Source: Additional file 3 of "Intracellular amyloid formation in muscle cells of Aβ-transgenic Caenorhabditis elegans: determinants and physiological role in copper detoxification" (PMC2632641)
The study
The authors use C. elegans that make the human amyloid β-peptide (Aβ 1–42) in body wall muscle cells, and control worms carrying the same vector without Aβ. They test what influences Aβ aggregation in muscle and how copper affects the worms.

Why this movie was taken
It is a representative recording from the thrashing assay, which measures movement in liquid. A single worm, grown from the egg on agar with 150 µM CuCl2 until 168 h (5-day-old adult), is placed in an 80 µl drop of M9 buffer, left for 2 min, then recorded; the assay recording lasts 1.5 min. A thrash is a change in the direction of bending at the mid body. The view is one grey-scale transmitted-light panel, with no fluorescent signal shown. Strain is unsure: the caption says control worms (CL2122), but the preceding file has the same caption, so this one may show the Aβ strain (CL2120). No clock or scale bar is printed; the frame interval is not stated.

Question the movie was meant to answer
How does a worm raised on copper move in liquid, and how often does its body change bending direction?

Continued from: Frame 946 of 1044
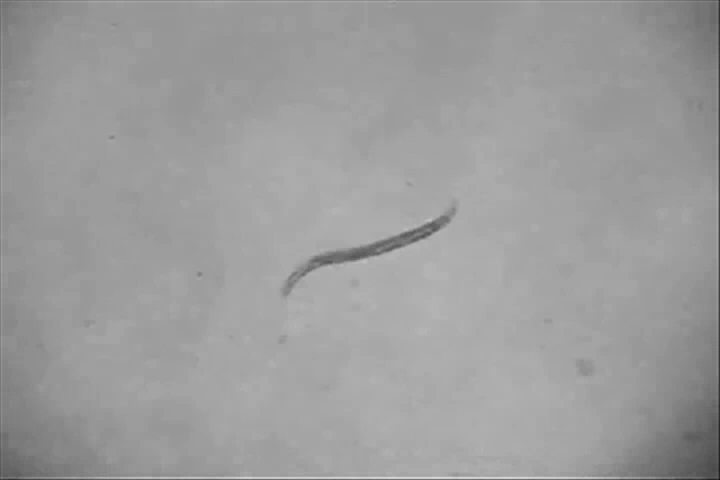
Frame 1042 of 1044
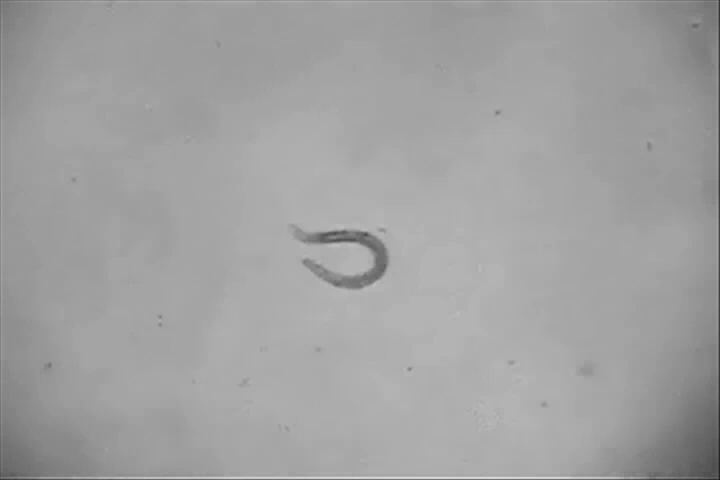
The worm slows into deep turning again at the end of the recording. After an ordinary reversal at about frame 960, the head curls round to meet the rear at 967–969, and deep bends on the same side follow at 989–991 and near 1009. The mid-body reverses eight times between 946 and 1021, and the last three cycles average about 20 frames against 15 before. From 1021 the bend is not released: the head winds inside a closed coil at 1033–1037, begins to cross the rear of the body by 1039, and at 1041–1042 is emerging outward while the tail is still curled in. This head-first order matches the earlier turns, so the posture at 1042 is the exit from a turn rather than a held bend.

Overall, this copper-reared worm swims forward with head-to-tail waves at about 14–15 frames per cycle, roughly 1.5–1.7 thrashes per second if the file spans 1.5 min. It slows when it turns, so the whole file holds only about 110 mid-body reversals, or 70–75 per minute on that assumption. Paralysis and lasting coiling are ruled out. Without a matched untreated worm and a confirmed strain, an effect of copper or Aβ cannot be shown.

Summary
The worm swims by a motor circuit that, in C. elegans generally, excites body wall muscle on one side while inhibiting the other, and passes each bend along the body. The movie shows the movement directly; the neural and muscle activity is inferred.

Two modes alternate. In steady swimming (most of frames 101–589 and 853–960), C-bends alternate through brief S-shaped handovers, each starting at the head and travelling to the tail. The cycle is usually 14–15 frames, and the worm gains about a tenth of a body length headward per cycle. In turning, strokes slow and deepen. The head curls into a near or closed loop at frames 65–67, 91–97, 603–605, 687–697, 713–727, 759–771 and 1033–1039; in the clearest cases it crosses the rear of the body and leads the worm out in a new direction. From 611 to 704 a cycle lasts about 31 frames. The body tilts out of plane from about 709 to 755. Every coil opens, apart from the last, which is opening as the file ends, and the steady rhythm at 853–946 matches that at 406–493, so there is no paralysis, lasting coiling or progressive fatigue.

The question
The movie answers this for one worm. It moves by coordinated head-to-tail bends, interrupted by tight turns. About 110 mid-body reversals occur in the file: 108 are clear, and a few more during the tilted stretch are uncertain. If all 1044 frames span 1.5 min, that is 70–75 thrashes per minute overall, made of about 1.5–1.7 per second in steady swimming and about half that while turning at 611–704. The timing is unstated, so only counts per frame are firm. Repeated video frames, roughly one in thirty, change this little.

In the paper's companion recording, another copper-raised worm with the same caption makes about 57 clear reversals in as many frames, and is coiled or foreshortened for much of the rest. That is roughly half the number here. The two files share repeated frames at the same positions, so they were probably converted alike. The difference could reflect strain or simply two individuals. Without worms raised without copper, and confirmed strains, no copper or Aβ effect can be judged.

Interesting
1. Turning, not only stroke rate, lowers the thrash count. Confidence is high that slow, deep turns reduce reversals in this worm, but low on their cause. Scoring steady cycle length and turn frequency separately, blind, with and without copper in both strains would show which one copper or Aβ alters.

2. One side bends more sharply. Most tight curls, and strokes typically 20–30% deeper through much of the steady swimming, fall on the same side in the image, and the worm's course curves that way. The curls at 759–793 go the other way after the body tilts, probably because it rolled over. Confidence is high for the imbalance and low to moderate for the roll. Omega and delta turns in crawling worms bend through the ventral side (PMC5030097), so marking the vulva would test whether this side is ventral.

3. The worm advances only about a tenth of a body length per cycle. Nearly whole-body C-bends might give little thrust, but the particles may lie at other depths, so confidence is moderate. Tracking beads in the worm's focal plane while measuring bend wavelength and amplitude would test this.

